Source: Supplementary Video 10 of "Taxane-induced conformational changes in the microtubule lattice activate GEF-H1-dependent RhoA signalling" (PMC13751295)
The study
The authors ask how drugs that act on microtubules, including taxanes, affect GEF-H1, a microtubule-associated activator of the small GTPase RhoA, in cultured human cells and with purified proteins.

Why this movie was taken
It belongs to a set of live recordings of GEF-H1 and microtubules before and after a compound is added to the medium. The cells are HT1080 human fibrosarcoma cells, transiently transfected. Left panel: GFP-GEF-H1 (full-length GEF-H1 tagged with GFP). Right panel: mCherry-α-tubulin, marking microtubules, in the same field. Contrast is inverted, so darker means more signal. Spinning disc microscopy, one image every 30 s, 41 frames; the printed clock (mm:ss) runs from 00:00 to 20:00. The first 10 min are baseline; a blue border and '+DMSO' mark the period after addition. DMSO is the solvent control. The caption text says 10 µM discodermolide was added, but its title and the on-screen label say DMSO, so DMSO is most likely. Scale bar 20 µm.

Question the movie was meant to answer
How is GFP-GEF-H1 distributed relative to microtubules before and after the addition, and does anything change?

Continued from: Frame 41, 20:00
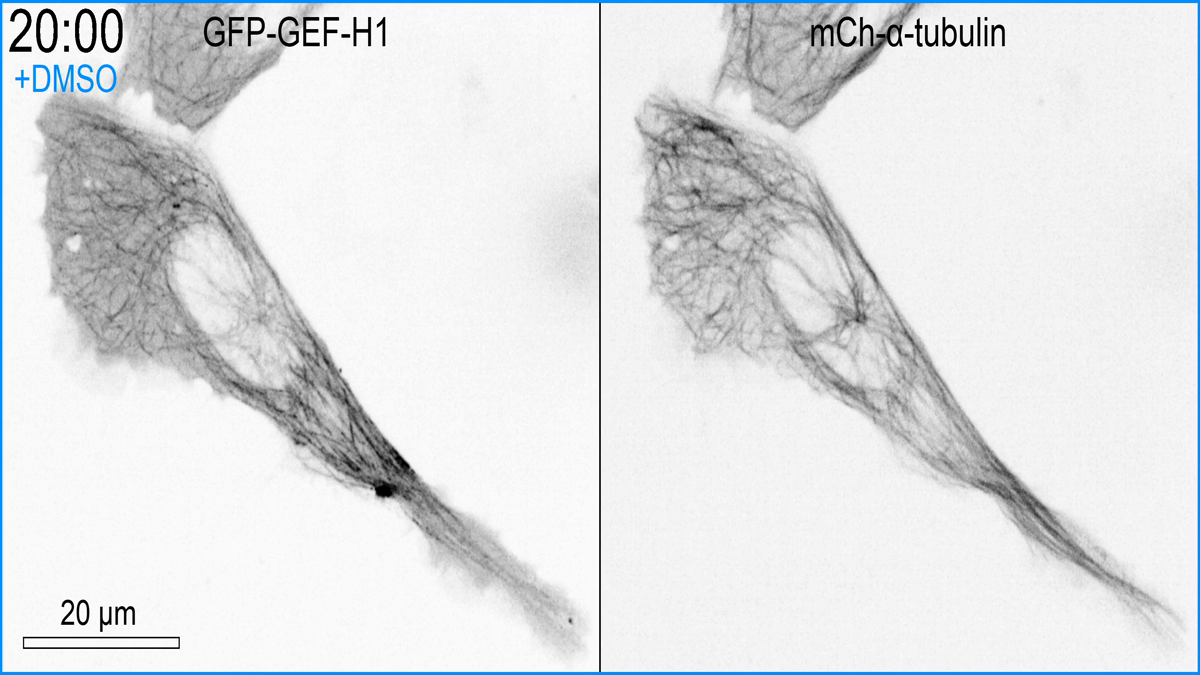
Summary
GEF-H1 in this HT1080 cell is split between a microtubule-bound pool and a soluble cytoplasmic pool. From other work, the bound form is inactive and release permits RhoA activation (PMC7399486). Through the baseline (00:00–10:00), GFP-GEF-H1 stays along filaments that bend, loop into a ring (about 04:00–05:00) and regroup, so binding survives remodelling. After the addition, it remains on the lattice to 20:00. Its contrast on microtubules over the space between them changes little in the broad end (about 1.6 to 1.5, mostly before addition) and between nucleus and tail (about 1.75 throughout). GEF-H1 and tubulin both become denser toward the tail and paler in the broad end, a gradual redistribution that starts in baseline. Only the tail bundle gains GEF-H1 contrast, again mainly before addition.

The cell meanwhile polarises. Nucleus and centrosome travel about 10 µm or more toward the broad end, which fans out; the flank near the tail draws in and, after 10:00, the tail lengthens. The contact with the neighbour opens in stages: small gaps by 05:00, a narrow bridge by 12:30, weakening at 17:30 and separation by 20:00. Actin-driven protrusion and tension probably drive these changes, most of which began in baseline. The spread area shrinks slowly, more before addition than after, and no abrupt whole-cell contraction is seen.

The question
GEF-H1 lines much of the microtubule network, with a diffuse pool between filaments, before addition (00:00, 05:00, 10:00) and after it (15:00, 20:00). No abrupt release follows addition: the match between GEF-H1 and tubulin patterns drifts down slightly across the whole recording with no lasting step at 10:00. In the paclitaxel movie of an HT1080 cell it drops in the first image after addition, while tubulin bundles, so the same comparison does detect release.

The movie answers the distribution question clearly and the effect question partly: it excludes large, rapid release in this cell, but not a modest change in bound fraction, which needs quantification across cells. Retained binding alone cannot settle the caption conflict, because GEF-H1 also stays on microtubules after discodermolide in the U2OS movie. Continued rearrangement without bundling fits DMSO better than a strong stabiliser.

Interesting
1. GEF-H1 does not follow tubulin density: relative to tubulin it is low at the centrosome and on the tail bundle, where it is faint at first and clearer later, but high between nucleus and tail. Lattice state, modifications or competing proteins could set its affinity. The mismatch is fairly certain, its cause is not. Test by staining for acetylated and detyrosinated tubulin and measuring GEF-H1/tubulin ratios.

2. GEF-H1 spots at the tail base (05:00) gather into one dense body by 20:00, without matching tubulin. This could be aggregate or condensate coalescence, or clustered cargo. Gathering is clear, identity is unknown. Test with endogenously tagged GEF-H1, FRAP, and endosome or aggresome markers.

3. Tail spots apparently move in both directions, pausing between runs. Twice, between 01:00 and 01:30 and between 17:00 and 17:30, one vanishes as another appears about 14 µm closer to the tip. Motor transport is plausible, but identity across 30 s gaps is uncertain. Test with imaging at one frame per second or faster, plus kinesin or dynein inhibition.

